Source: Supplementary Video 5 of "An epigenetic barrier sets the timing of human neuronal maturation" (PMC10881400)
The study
The authors make cortical neurons from human pluripotent stem cells, with neurons born at about the same time, and test whether chromatin regulators affect how the neurons mature. Inhibitors are given only to the dividing precursor cells and washed out before neurons are made.

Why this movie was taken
It is one of a set comparing neurons from precursors given different inhibitors or only solvent (DMSO). Here, WA09 (H9) precursors received UNC0638 (4 µM), an inhibitor of the histone methyltransferases EHMT1/2, from day 12 to day 20. Neurons were infected at day 25 with a lentivirus carrying the calcium sensor GCaMP6m (brighter when calcium rises) and filmed at day 40. No stimulation is described. One field, widefield fluorescence, 10× or 20× objective, no scale bar. Intensity is shown in false colour, from dark blue (low) to red and white (high). Frames are roughly 0.2 s apart; the printed clock, apparently min:s, runs from 00:00 to 03:14.

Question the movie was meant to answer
What does calcium activity look like over time in individual neurons and across the field after this precursor treatment?

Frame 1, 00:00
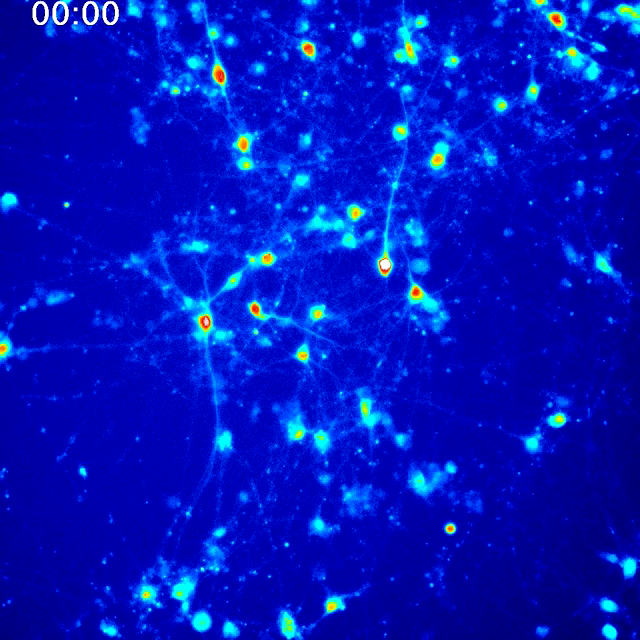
These are human cortical neurons, about 20 days past the end of precursor treatment, sitting in a loose network and firing, if at all, on their own. When such a neuron spikes, voltage-gated channels let calcium into the soma. Glutamate receptors and internal stores can add more, and pumps then clear it, so GCaMP6m brightens quickly and fades over about a second or longer. EHMT1/2 normally deposit the repressive mark H3K9me2. Blocking them only in precursors asks whether chromatin set before neuronal birth still governs how soon the daughter neurons acquire the channels, receptors and synapses needed for activity. Isolated transients would suggest cell-autonomous firing, while shared ones would suggest coupling.

The neurons already have polarity: one very bright soma sends out a long, thick process, another extends several branches, and fine neurites run between loose groups of cells. Somata differ widely in GCaMP6m signal, but one frame cannot separate elevated calcium from high sensor expression after lentiviral infection, or from cells lying in or out of focus. The brightest soma may be mid-transient, or simply calcium-loaded or rich in sensor. The isolated, round, process-free bright cell could be unhealthy. Whether any of them is active depends on the change from this baseline.

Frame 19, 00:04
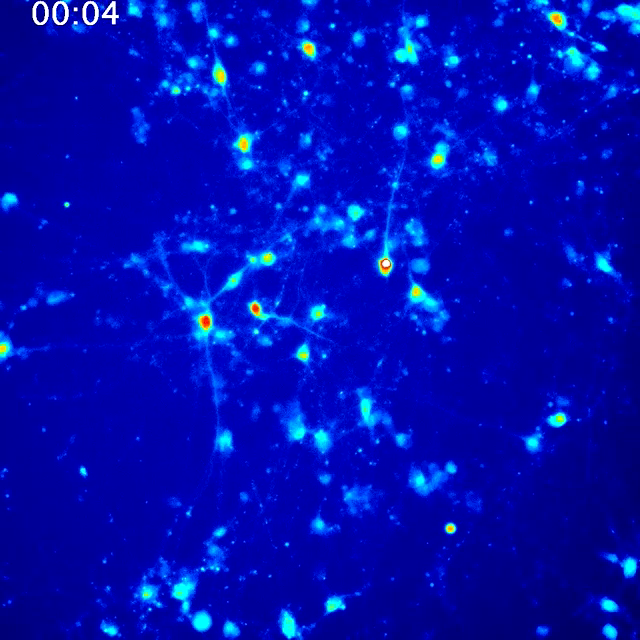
Many of these neurons share calcium transients, so the cells are probably firing in bursts together rather than each on its own. The movie seems to open during or just after one such event. GCaMP6m falls within the first second in many separated somata and in the fine neurite mesh, rises again in several of them at about 00:01 to 00:02, then decays toward 00:04. This second rise takes the branched neuron and the soma along the brightest neuron's process back to about their opening level, so it is a second round of firing rather than a faint echo. The triangular soma just below and beside the brightest cell follows the same course. A likely mechanism is recurrent glutamatergic drive, with spikes opening calcium channels and pumps then restoring baseline, although one decay and one rebound cannot prove synaptic coupling.

The fall is uneven: some somata lose much of their signal while many dim cells barely change, and a rise cannot come from bleaching. The round, process-free cell and other quiet cells do lose a little in the first second, so early bleaching or settling illumination adds slightly to the opening fall. The brightest neuron stays saturated until about 00:04, suggesting high resting calcium or sensor load. After its first second the round cell is flat, consistent with its not being an active neuron.

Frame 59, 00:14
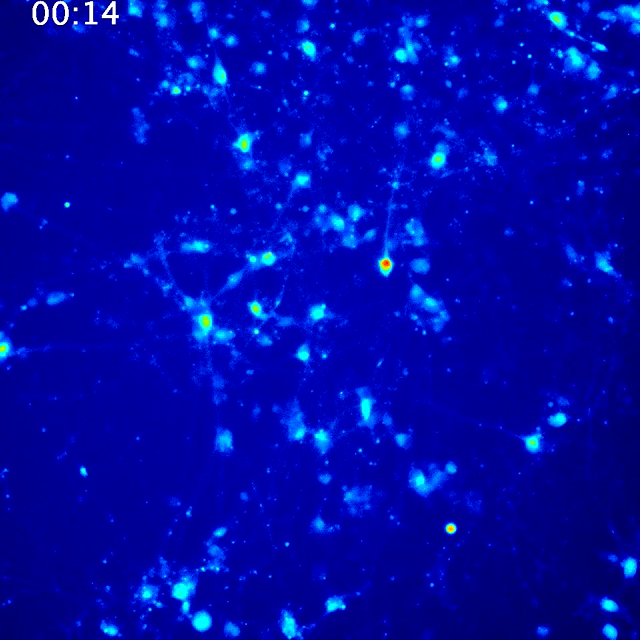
The neurons are now in a mostly quiet phase, clearing the calcium left from the opening burst, interrupted by one small shared event. The decay was not finished at 00:04 as I implied: the branched neuron and its neighbour keep falling until 00:14, and their processes fade too. At about 00:07 to 00:08 the branched neuron, the upper-left neuron, the triangular soma and an upper-right soma step up together for a second or two while most cells do not, probably a partial event that failed to recruit the network. The triangular soma reaches near-baseline about three seconds after 00:04, before that event.

In the branched neuron calcium stays raised for several seconds after each step, longer than GCaMP6m's own unbinding. Heavy loading, slow pumping or release of calcium taken up by mitochondria could explain this, and renewed firing at 00:07 prolongs it. The brightest neuron drops out of saturation, so part of its signal was transient rather than fixed sensor load.

The round, process-free cell holds nearly steady, so bleaching explains little of these falls. One neuron toward the right, with a long process, brightens modestly while its neighbour hardly changes, hinting at some independent firing between bursts.

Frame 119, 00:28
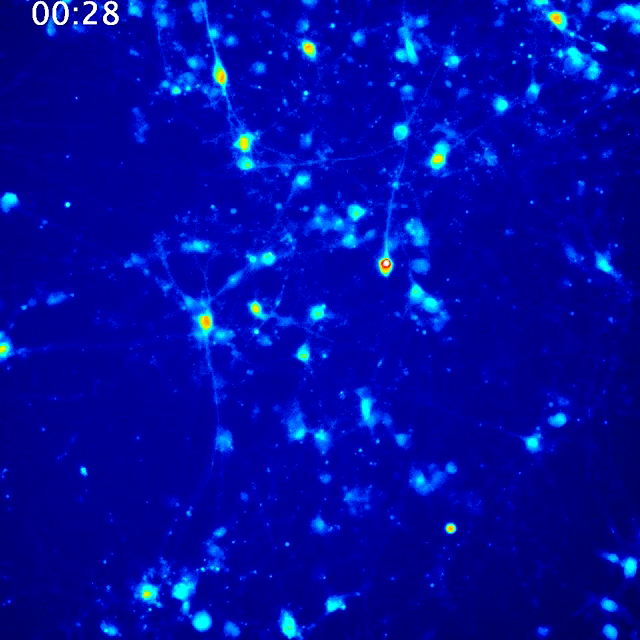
The neurons fire a second shared burst, now with its onset caught, which strengthens the case for a coupled network. From about 00:15 GCaMP6m rises in somata across most of the field, and calcium signal fills long neurites joining distant cells. Backpropagating spikes opening calcium channels probably light these processes.

Timing differs between cells: some somata are already fading by 00:18, when the branched neuron, the triangular soma and an upper-edge soma are at their brightest, suggesting longer or renewed firing there. Most fall by 00:23, though the branched neuron stays above its 00:14 level.

Two separate rises follow. At 00:25 to 00:26 a weak, partial event recruits mainly upper neurons, the brightest neuron and one at the left edge, and it is fading by 00:27. At 00:28 the upper-left neuron, other upper cells, their connecting neurites and a lower-left soma begin to rise again. The triangular soma barely joins the first event, so recruitment varies between events. Synaptic depression or potassium-current afterhyperpolarization could limit this follow-up.

The neuron toward the right with the long process dims during the burst while its neighbour brightens, supporting some independence. The round cell stays steady, arguing against changes in illumination.

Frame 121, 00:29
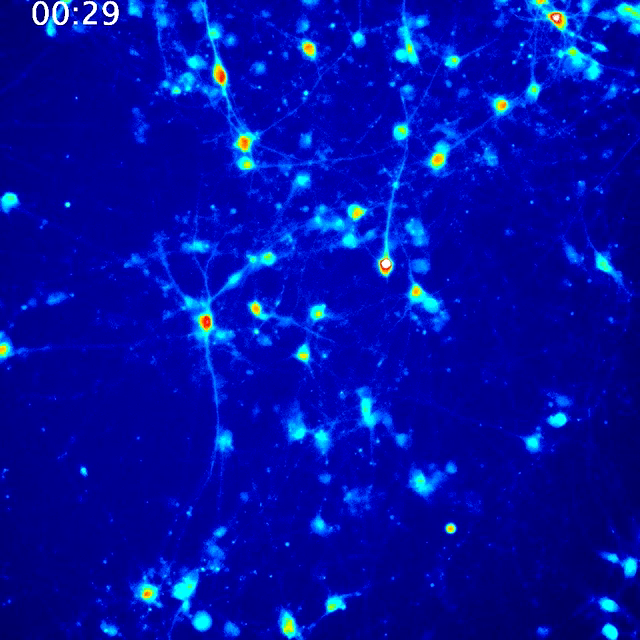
The neurons fire a third shared burst, about 13 seconds after the one that began at 00:15. Within roughly a second, GCaMP6m rises in somata from the upper edge to the lower groups, and many fine neurites light up between them, consistent with spikes invading dendrites and axons. The triangular soma now responds strongly, as does an upper-right neuron whose brightened process runs toward another active soma. The branched neuron climbs again along with its branches.

The rise seen in upper cells at 00:28 was the start of this burst, distinct from the small event at 00:26 that had already faded. Most likely, recurrent excitation crossed a threshold and drew in the rest of the network, so any depression left by the earlier burst or by the small event has not prevented wide recruitment.

The triangular soma's immediate neighbour barely changes, and the round, process-free cell stays steady, so this is not a field-wide brightness shift. The unresponsive cells may be silent, immature or non-neuronal.

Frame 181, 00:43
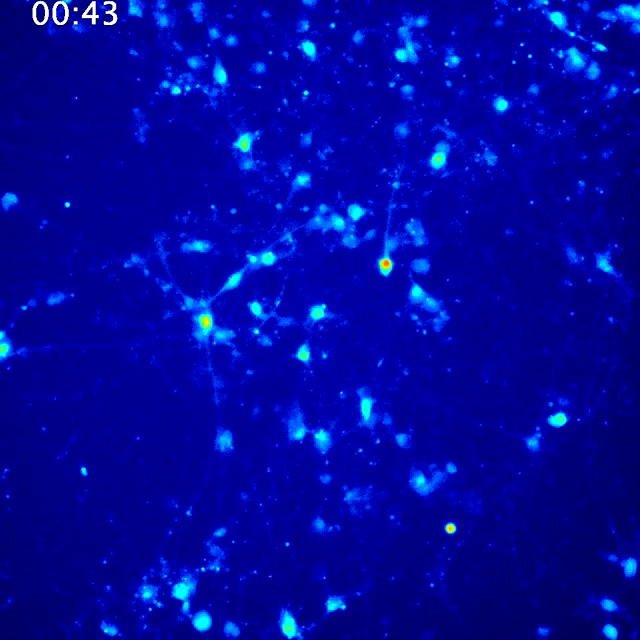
The neurons clear the calcium from the third burst and then fire a smaller event that recruits only some of them. Most somata and neurites fade between 00:31 and 00:38. The soma along the brightest neuron's long process is near baseline by 00:36, while the brightest and branched neurons decline more slowly, again suggesting heavier loading or slower clearance.

At about 00:41, the triangular soma, an upper-right soma and one in the central cluster brighten together, with a slight rise in the branched neuron, and all fade by 00:43. The soma along the brightest neuron's process and the lower-left soma do not visibly rejoin. This comes about 12 seconds after the last burst, close to the previous interval, so the network may be nearing threshold again with too few neurons ready to carry a full burst. Synaptic depression or afterhyperpolarization could explain that, although a brief peak may fall between sampled frames.

One of the lower-right pair ends brighter as its neighbour dims, so not every cell follows the network.

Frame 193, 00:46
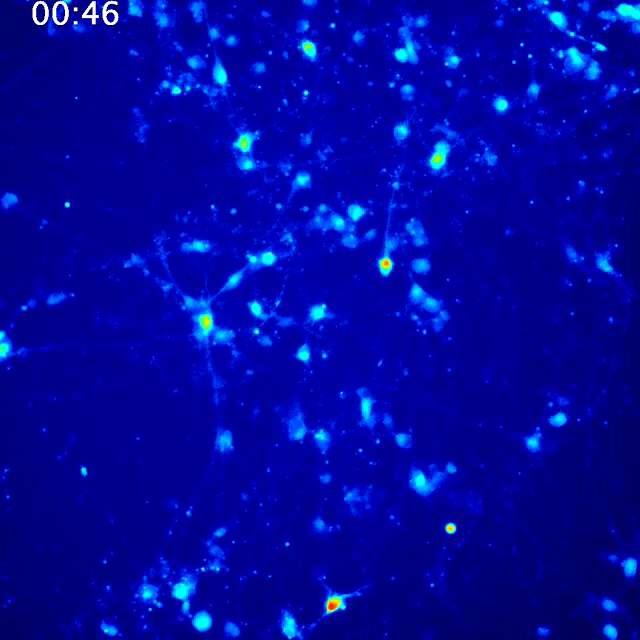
One neuron at the lower edge now fires strongly on its own, the clearest sign yet that these cells can be active outside the shared bursts. Its GCaMP6m begins to rise late in 00:44, climbs steeply by 00:45 and stays high through 00:46. Several short processes light up with the soma, probably as spikes invade its dendrites and open calcium channels there. The plateau suggests a train of spikes rather than one. Its closest bright neighbour dims over the same seconds, so this is not local synaptic recruitment of both cells.

In about the last half-second, several separated upper neurons begin to brighten together, along with some fine neurites, while central and lower somata mostly stay low. This may be the start of another shared burst, about 17 seconds after the third. The lower neuron leads by over a second, but order alone does not make it the trigger; it may simply be intrinsically excitable.

In the lower-right pair, the brighter cell now fades while its neighbour rises slightly.

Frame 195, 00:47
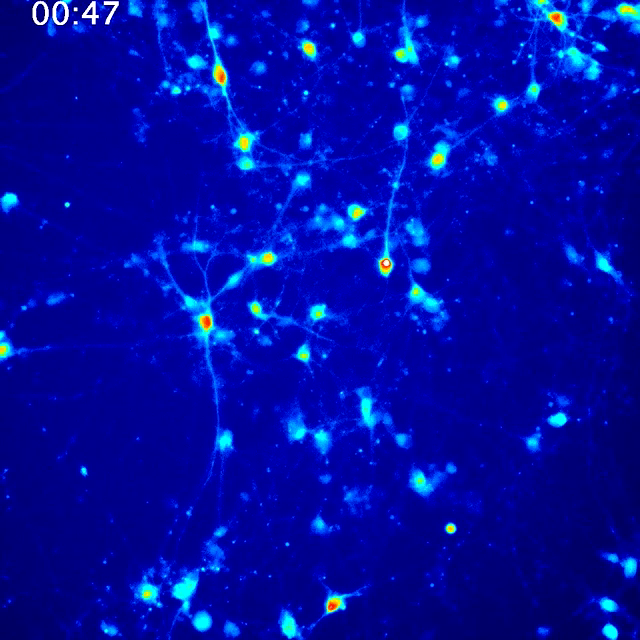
The neurons complete the shared burst that was only beginning at 00:46, their fourth, so the early rise in upper cells was indeed its leading edge. Within about a second GCaMP6m climbs steeply in an upper-left neuron and in an upper-right one with radiating dendrites. The branched neuron, the central somata and a lower-left soma also rise, and the brightest neuron saturates again. Long neurites light up between separated cells, probably because spikes invade them and their small volume lets calcium rise quickly.

Bursts now fall about 13 and then 17 seconds apart, which suits recurrent excitation with variable recovery better than a strict pacemaker. The partial event at 00:41 may have delayed this one by leaving some synapses depressed, but that is a guess.

The lower-edge neuron holds its earlier plateau with no clear added rise, so whether it joined is unclear. Many lower somata gain little, and the round cell remains steady.

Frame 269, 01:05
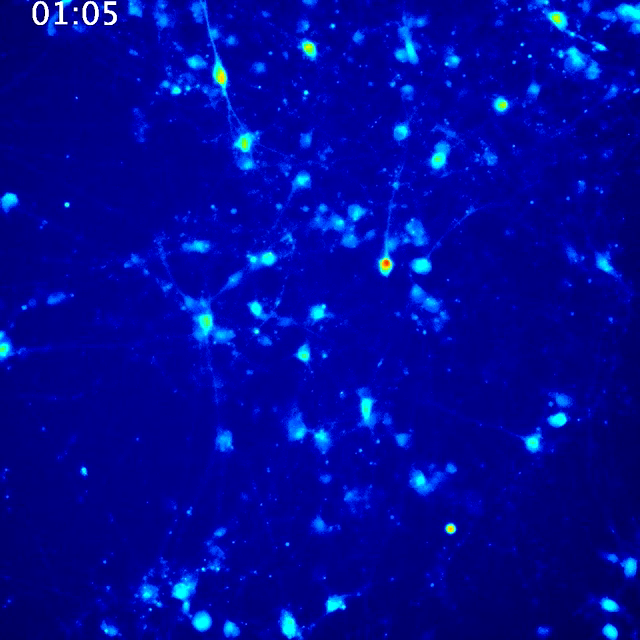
The neurons carry the fourth burst in two surges, clear its calcium, then restart firing in only a few cells. The branched neuron and its neighbours climb further by 00:49, dip briefly around 00:51, then rise together again at 00:52 with the upper-left neuron, the triangular soma and the central somata. The network therefore reignites about five seconds after the first surge, before calcium has cleared, so synaptic depression did not silence it. The brightest neuron stays saturated through both. Most somata and neurites are falling by 00:56. A small step at about 00:58 in the branched neuron, an upper-edge soma and one of the lower-right pair looks like a partial event; otherwise the branched neuron declines to 01:05.

An upper-right soma stays high until about 01:01, suggesting extra firing of its own or slower clearance. The lower-edge neuron returns near baseline by 00:55, so its earlier plateau was a finite firing episode.

By 01:05, the upper-left neuron and its process brighten again, as does, slightly, a soma beside the brightest neuron, which sends out a thin process. That soma stayed dim throughout the burst, so dimness then did not mean it was silent or non-neuronal; it may be weakly coupled. Whether this grows into a fifth burst is unclear.

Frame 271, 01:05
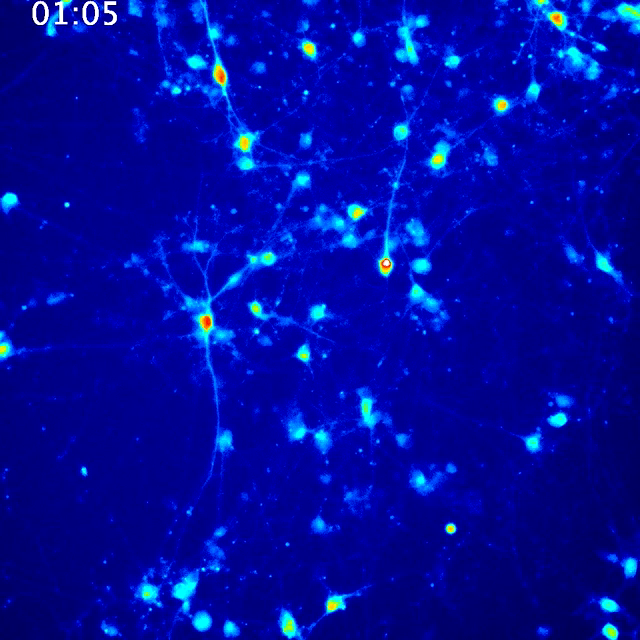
The few cells restarting at 01:05 were the leading edge of a fifth network burst, which recruits most of the responsive neurons within the same clock second. The upper-left neuron was already bright and gains only modestly, whereas the branched neuron climbs steeply and calcium signal fills its upper branches and long descending process. The brightest neuron saturates, central and lower-edge somata rise, and fine neurites light up between distant cells. Spread this fast fits spikes and synaptic excitation, not a slow intercellular calcium wave.

Some upper cells led the fourth burst as well, so activity may sometimes enter from that side, perhaps from excitable neurons there or beyond the field. This burst comes about 19 seconds after the fourth, keeping the intervals irregular.

The soma beside the brightest neuron had made a small rise with the leading cells and gains nothing more now. Since that rise fell within a second of the burst, it could be a weak response to the same input rather than independent firing. The lower-right pair and the round cell barely change, so recruitment remains selective.

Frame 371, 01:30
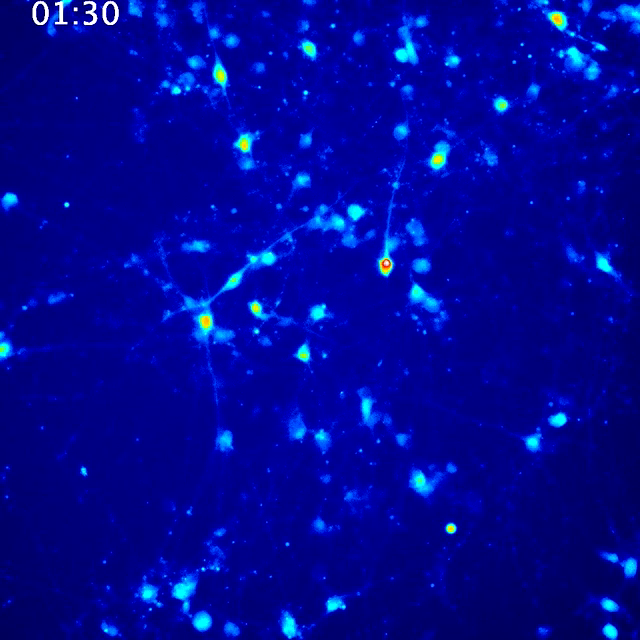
The neurons clear the fifth burst and then fire two more, a sixth from about 01:17 to 01:18 and a seventh from 01:26, so the network can reignite after only about eight seconds. Most cells are dim by 01:13, although the branched neuron and an upper-right soma decline later. In the sixth burst GCaMP6m climbs in the upper-left neuron, central somata and branched neuron, the brightest neuron saturates, and lower-left and other lower somata join; most are falling by 01:24. In the seventh, the upper-left and branched neurons, the brightest neuron, the triangular soma and fine neurites rise again within about a second, then fade by 01:30. It recruits fewer cells than the sixth, as expected if synapses or excitability had only partly recovered.

Some neurons fire off this rhythm. The soma beside the brightest neuron stays dim in both bursts but brightens between them, from 01:23, with its thin process, further supporting weak coupling. At 01:30 a spindle-shaped cell along the branched neuron's upper branch is bright with a long process into the central cluster, while the branched neuron's soma and descending process are falling. What I called part of that neuron's branch is therefore probably a separate neuron, though a local dendritic calcium rise could look similar.

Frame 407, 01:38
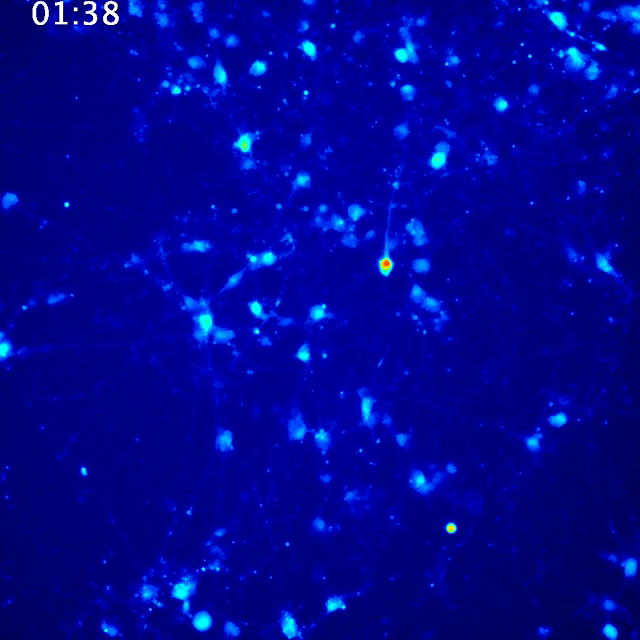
The neurons clear the seventh burst without another field-wide one, while a few cells fire singly or in small groups. The upper-left neuron drops sharply over about two seconds from 01:30, while the triangular, upper-right and central somata finish fading alongside. Their shared decline is the tail of the burst that began at 01:26.

The spindle-shaped cell and its long process brighten once more at about 01:32, just before a small step in the branched soma and one of the lower-right pair, then dim by 01:35, whereas the branched soma takes until 01:38. The different timing and decay support two separate neurons, with heavier calcium loading or slower clearance in the branched one.

A soma far above the brightest neuron begins rising by 01:34, is brightest at 01:35 and is nearly dim by 01:38. As it fades, a different soma, right of the upper-left neuron, brightens at 01:37 and then declines. Neither visibly recruits its neighbours, so these brief transients probably reflect intrinsic excitability or sparse synaptic input below the threshold for a network burst. The round cell stays steady.

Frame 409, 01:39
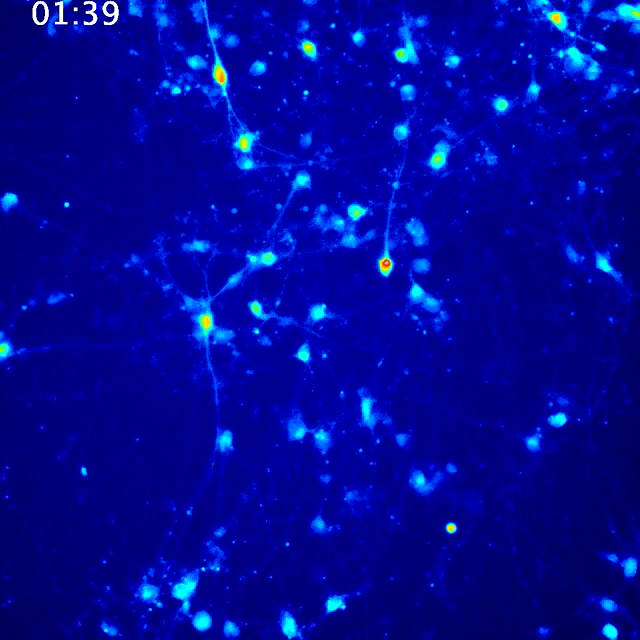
The neurons fire an eighth shared burst, about 13 seconds after the seventh. Within about a second, GCaMP6m climbs most steeply in the upper-left neuron and along its process, and rises in the upper-right somata, a soma at the edge of the central cluster, the brightest neuron and the branched neuron. Fine neurites light up between separated cells, again suggesting fast spike-driven excitation. The quiet seconds since the last burst were probably enough for synapses and excitability to recover.

The branched neuron's long descending process fills with calcium signal, while the spindle-shaped cell on its upper side gains little so far. This reverses their pattern at 01:30 and further supports two separate neurons.

The triangular soma just below the brightest neuron brightens with a thin process, while the weakly coupled soma between them stays dim, so close neighbours receive different drive. The lower-right pair and the round cell barely change, and many other cells stay dim, so recruitment remains selective.

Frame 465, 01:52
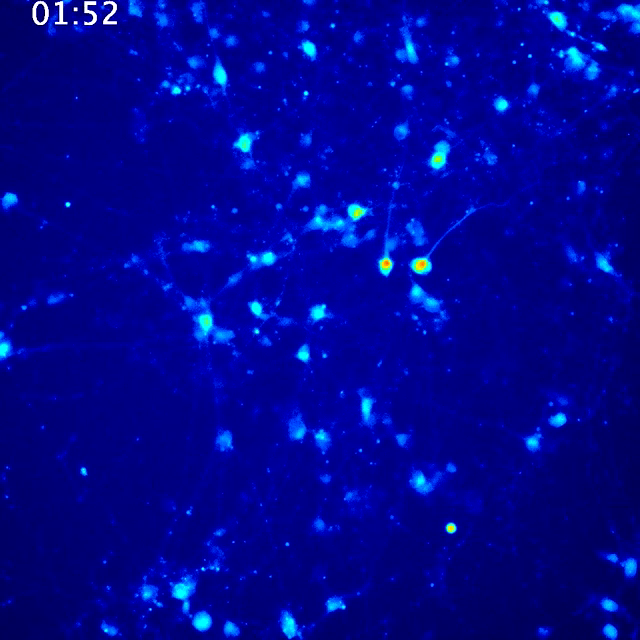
The neurons carry the eighth burst to its peak, clear its calcium and then restart in a few cells. At 01:41 the branched and brightest neurons are at or near saturation, while calcium signal fills their long processes. Two cells fire late. A large upper-right neuron that had stayed dim through every earlier burst lights up about two seconds after onset, saturates with several radiating processes until about 01:44, and fades by 01:48. It probably crossed threshold only after prolonged input, or fires rarely on its own. The branched neuron again decays slowly.

The weakly coupled soma also stays dim through the first two seconds, then jumps at about 01:42 with its curved process, a second after that large neuron, and fades. Its late firing could be delayed input from the burst as well as an independent rhythm; inhibition early in bursts is possible but untested.

By 01:52 it fires again, with an upper-right soma and then, more weakly, a soma at the edge of the central cluster, while the triangular, branched and upper-left neurons remain low. This is a partial event or the edge of a ninth burst.

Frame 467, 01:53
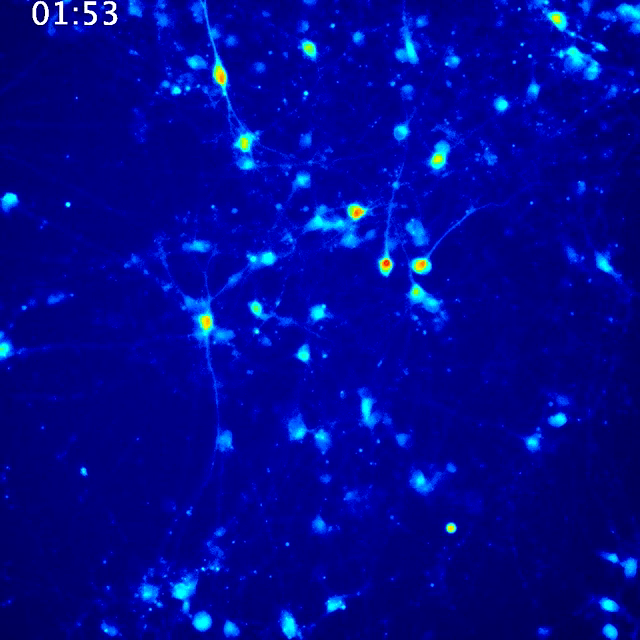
The neurons turn the partial restart at 01:52 into a ninth network burst, about 14 seconds after the eighth. Within about a second, GCaMP6m climbs steeply in the upper-left neuron and along its process, and in the branched neuron, whose long descending process fills with calcium signal. The soma at the edge of the central cluster rises further, the triangular soma joins, and several upper somata and fine neurites between them brighten. The brightest neuron gains only modestly, so this is probably still the rising phase.

The central soma, the upper-right soma and the weakly coupled soma were rising while the upper-left neuron was still low. Activity therefore does not always enter through the upper-left neuron; the first cells probably vary with which are most recovered or excitable.

The weakly coupled soma holds the level it reached about a second earlier. It gains nothing as the rest ignite, but having fired just before them it cannot be called silent for this burst. The lower-right pair and the round cell barely change.

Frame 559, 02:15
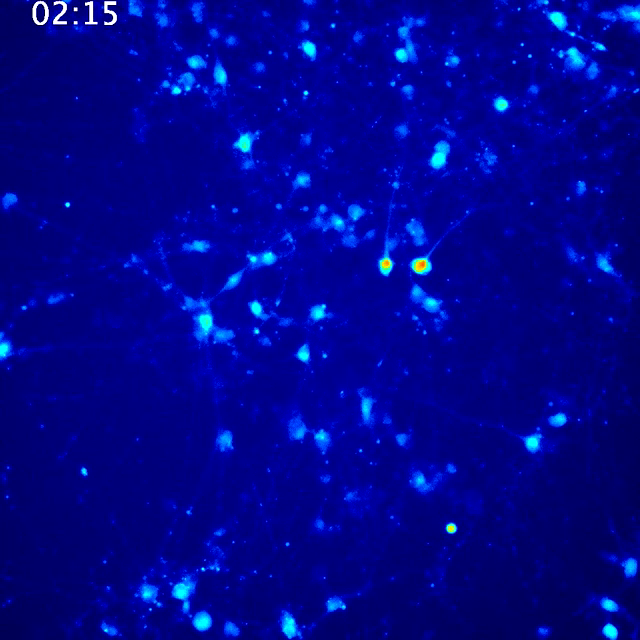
The neurons carry the ninth burst through two surges, then go about 22 seconds from its onset without another network burst, the longest gap so far. The upper-left neuron and triangular soma begin fading at 01:56, then rise again with other upper cells at 01:57 to 01:58, so the network briefly reignites. The branched and brightest neurons are saturated into this second surge. The branched neuron then falls to 02:15, with only small steps between about 02:07 and 02:10 that a few upper cells share, probably partial events.

The weakly coupled soma falls through both surges, reaching its lowest level at about 02:00, then jumps within a second and stays high to 02:15, suggesting sustained or repeated firing while the network is quiet. This mismatch makes inhibition during bursts possible, though an independent rhythm would also explain it.

Other neurons fire singly: one at the upper edge from 01:57 to 02:01, one just above the weakly coupled soma between 02:00 and 02:06, and a round upper-right soma repeatedly, peaking near 02:12. One of the lower-right pair brightens with its long process by 02:12 while its partner does not. Scattered firing therefore continues without tipping the network into a burst.

